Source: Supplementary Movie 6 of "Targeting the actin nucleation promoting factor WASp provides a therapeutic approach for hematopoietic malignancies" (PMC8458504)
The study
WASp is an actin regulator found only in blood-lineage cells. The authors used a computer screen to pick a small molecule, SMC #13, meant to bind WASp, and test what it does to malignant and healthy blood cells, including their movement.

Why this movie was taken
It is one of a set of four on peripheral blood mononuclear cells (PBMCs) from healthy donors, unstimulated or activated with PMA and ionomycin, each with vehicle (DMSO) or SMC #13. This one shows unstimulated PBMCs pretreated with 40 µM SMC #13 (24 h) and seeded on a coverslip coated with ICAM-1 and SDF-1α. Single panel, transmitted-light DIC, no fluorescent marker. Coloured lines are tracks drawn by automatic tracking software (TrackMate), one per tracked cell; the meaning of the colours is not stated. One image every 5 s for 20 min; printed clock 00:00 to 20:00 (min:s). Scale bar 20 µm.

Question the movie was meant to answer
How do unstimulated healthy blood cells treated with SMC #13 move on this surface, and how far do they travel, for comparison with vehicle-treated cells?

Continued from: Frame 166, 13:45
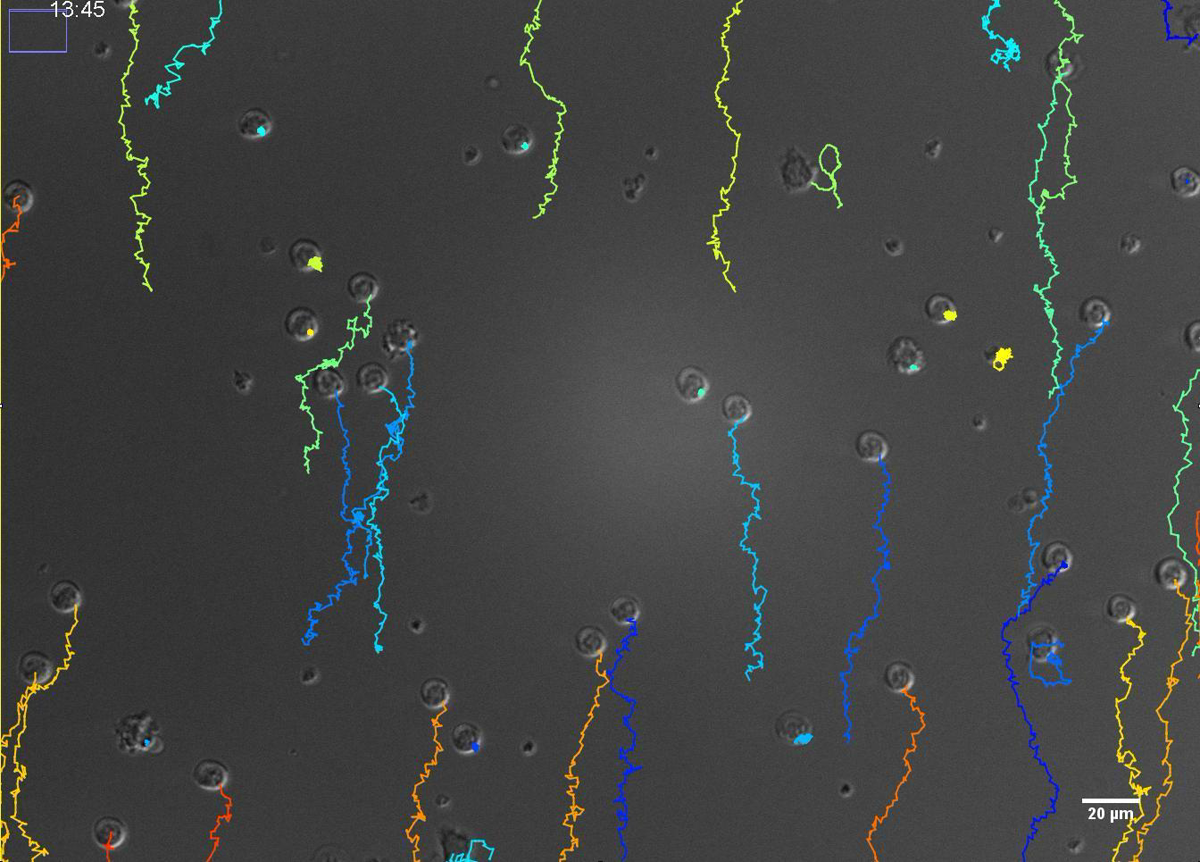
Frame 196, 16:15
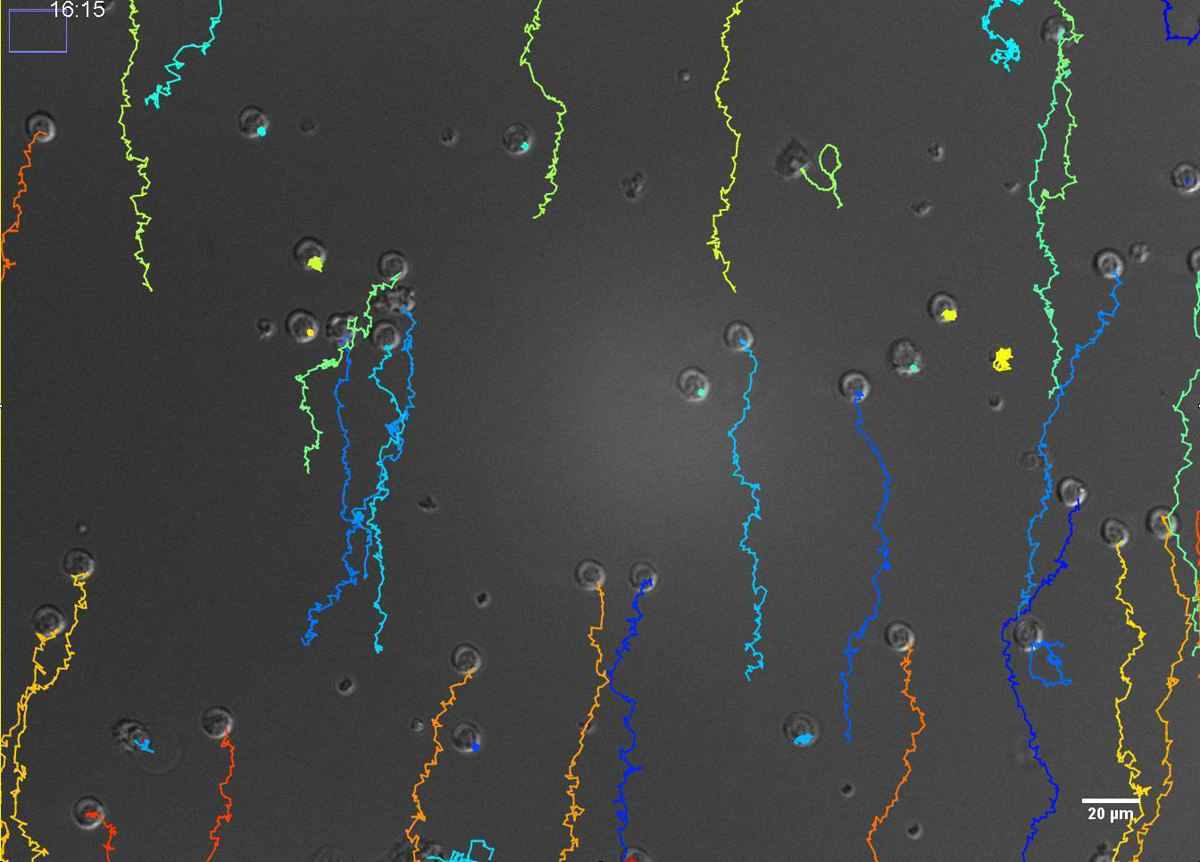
The ragged cell near the lower left is breaking down rather than preparing to crawl. The clear bubble on its side keeps swelling, from about 10 µm across near 14:00 to roughly 15 µm now, and turns faint and smooth, while the rough body beside it shrinks to about half its broadened area. The bubble grows from one edge, with the remnant left at its rim. This looks like membrane ballooning in lytic death; similar ballooning is described for necroptotic cells whose membrane fails to rupture (PMC12779560). One cell cannot implicate SMC #13.

A second drifting lymphocyte changes state. From about 14:15, close to two held cells and the first blebbing drifter, its smooth outline breaks into shifting lobes and it goes on blebbing as it is carried about 18 µm. Contact could have contributed, but two such cells cannot show that.

Most drifting lymphocytes gain another 10–27 µm, still round. One advances about 23 µm but stops by 15:50 while others continue, again fitting local capture.

The first granular cell slides slowly about 6 µm obliquely, now rounder and smoother, so this movement could be drift. The second shifts about 4 µm, with continued remodelling but little net travel. Held lymphocytes still neither spread nor polarise visibly.

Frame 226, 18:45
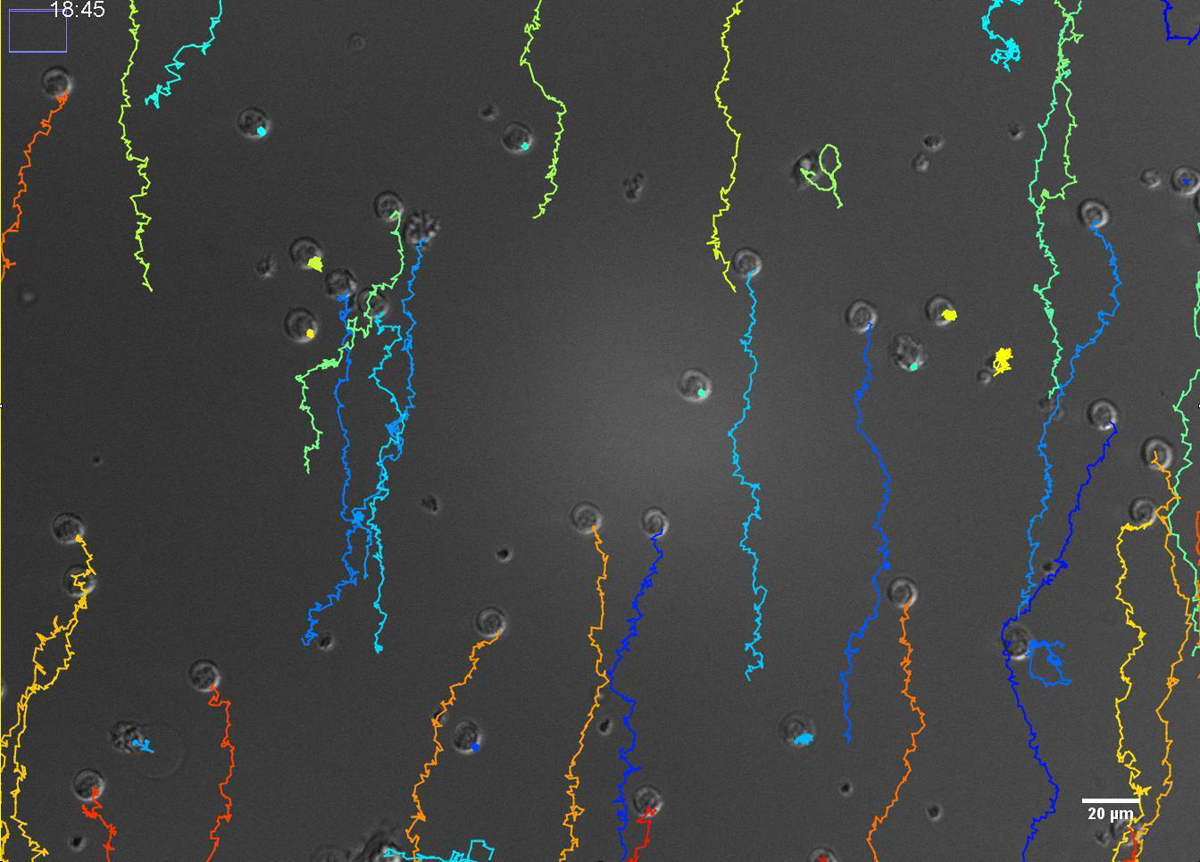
The current still dominates lymphocyte movement: most drifters gain about 12–29 µm and remain round, without a clear leading lamella or uropod. One near the right edge departs from this pattern. After a short downstream step it nearly stops by 16:40, then slides about 8 µm mostly sideways while nearby cells continue downstream. It may be swinging on local bonds, following deflected flow or crawling weakly; its round shape cannot decide.

Both irregular drifters go on blebbing. The first travels about 25 µm downstream, briefly touching a smooth lymphocyte that then separates from it. The second covers only about 13 µm and lies close to the held pair. Their lobes shift constantly without forming one lasting front, so the blebs probably do not propel them.

The second granular cell, probably a monocyte, reverses again and moves about 5 µm obliquely upstream, best explained by actin-driven traction. The first creeps about 5 µm sideways and slightly upstream, so the current alone is an unlikely cause. One larger held cell, rough from the start, develops a more ragged edge in place. The failing cell keeps its shrunken body at the rim of the faint round bubble, supporting membrane failure. Most held lymphocytes remain fixed and unpolarised.

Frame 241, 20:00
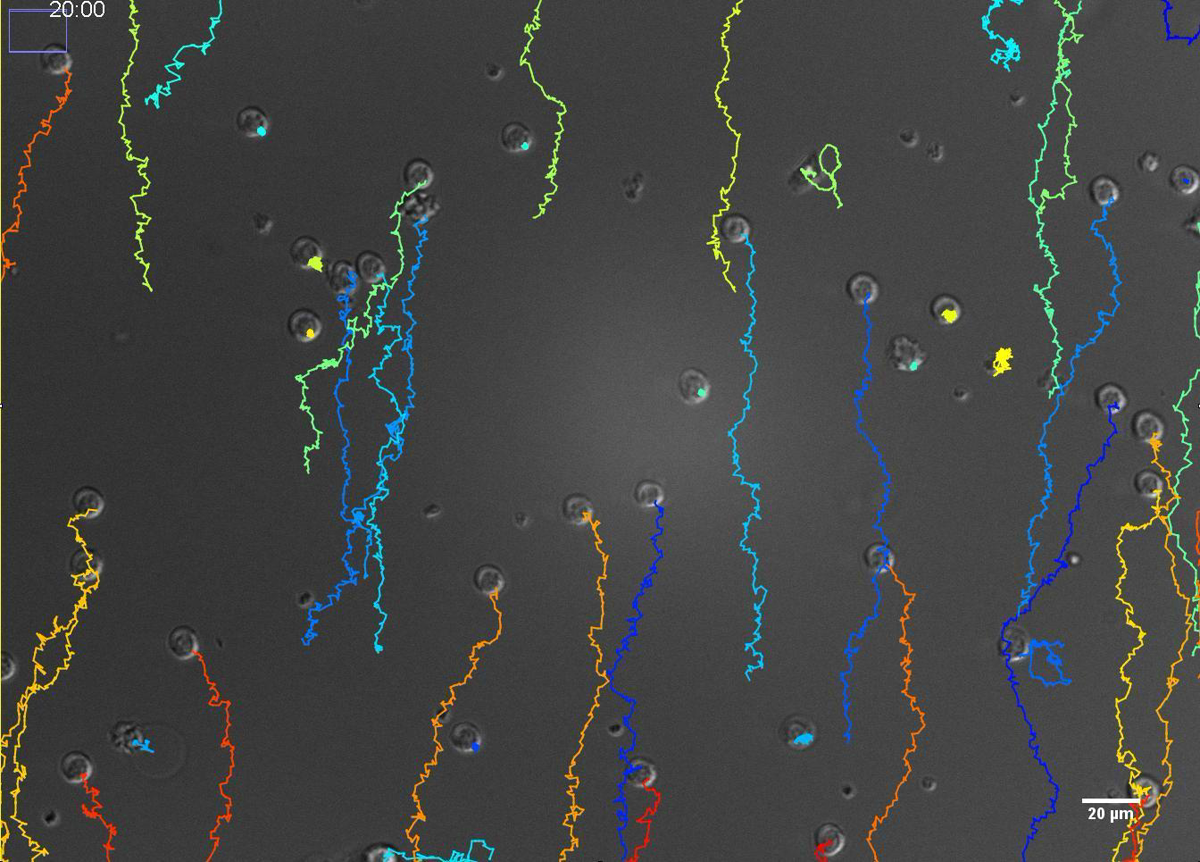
The movie ends as it ran, with the current carrying loosely held lymphocytes rather than the cells crawling. Most drifters gain about 6–15 µm in 75 s and stay round, without a clear leading edge or uropod. Neighbours still differ: one advances about 4 µm while the cell beside it covers 10 µm, fitting unequal tethering, perhaps through LFA-1 on ICAM-1.

The second blebbing drifter almost stops beside the held pair. It keeps throwing out and taking back lobes, one on a thin neck near 19:15, and looks smoother only at the very end, so its cortex is still contracting. A smooth lymphocyte moves about 12 µm and comes to rest against it. Another smooth lymphocyte slides obliquely about 14 µm until it touches the first blebbing drifter. Deflected flow, or stickiness of the blebbing surfaces, could bring about both contacts.

The two granular cells followed earlier show little net movement, and the failing cell and held lymphocytes are essentially unchanged. Long tracks therefore mostly record transport, so only the vehicle movie can show whether SMC #13 altered adhesion or motility.

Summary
ICAM-1 gives lymphocytes an LFA-1 foothold, and SDF-1α, known to act through CXCR4, should favour polarisation and Arp2/3-driven crawling, which WASp can support. In this movie the lymphocytes, probably the small round cells, mostly did not do this. From 00:00 to 20:00 one group held its place without visible spreading. The other was carried in nearly one direction, round and without clear uropods. Platelet-sized bodies moved the same way while neighbours stayed fixed, so a slow current is the likely driver. Individual drifters paused and restarted, probably as weak bonds caught and released. One was obstructed by a held neighbour from about 06:00 to 10:00.

Three kinds of cell departed from this. Granular cells, probably monocytes, reshaped repeatedly and moved across or against the current (by 02:30 and 05:00 for the first; by 11:15, 13:45 and 18:45 for the second, after it had gone about 20 µm downstream by 08:50). Two drifting lymphocytes lost their smooth outline and then kept blebbing: one was pear-shaped from about 05:00 and blebbed from 06:10, the other blebbed from about 14:15. A compact ragged cell blebbed at 13:25, then shrank beside a clear bubble that swelled to about 16–18 µm, probably lytic damage.

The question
The movie answers this partly. Distance is measurable: several drifters tracked throughout moved roughly 105–160 µm net in 20 min (about 5–8 µm/min), whereas held lymphocytes ended within about 2 µm of their start (compare 00:00, 07:30 and 20:00). Mode of movement is less certain: shared direction, round shape and co-moving small bodies (07:30, 08:45) indicate mostly passive transport, so track length should not be read as motility. Weak crawling within the drift cannot be excluded. The vehicle movie of resting cells shows the same pattern: round cells share one direction on equally straight tracks, at about 5 µm/min against about 7 here. The drift is therefore not a product of SMC #13, and the small speed difference may only reflect a different current. In the movie of activated cells with SMC #13, where no strong common transport appears, full-length tracks were only 10–30 µm net. A fair test needs matched or no flow.

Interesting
First, similar-looking lymphocytes either held for 20 min or drifted. This could reflect different LFA-1 activation, CXCR4 levels or cell subset, or patchy coating. In other work, T cells crawling on ICAM-1 with SDF-1α under flow head upstream (PMC10651737), which makes downstream crawling the less likely reading. I am confident of the split, not of its cause. Blocking LFA-1 or CXCR4, staining for subsets, and repeating with no flow and with defined flow would test it.

Second, two granular cells remodelled and moved against or across the current despite SMC #13, often with a compact knob at the trailing edge, so polarity survives. Similar looping granular cells appear in the vehicle movie. Monocytes may rely on WAVE or other actin pathways, or WASp may be incompletely affected. I am moderately sure the movement is active, but not of cell identity or mechanism. CD14 labelling, an actin reporter, an Arp2/3 inhibitor and a WASp level measurement would help.

Third, two lymphocytes began sustained blebbing and one ragged cell ballooned. Blebbing driven by cleaved ROCK1 and actomyosin is typical of apoptosis (PMC11139034), and the clear bubble suggests lytic death, but activation or handling injury is possible. I am confident of the blebbing, not of its cause. A blebbing drifter also appears in the vehicle movie, so it need not reflect toxicity. Annexin V with propidium iodide, plus counts of such cells in vehicle and treated samples, would test this.

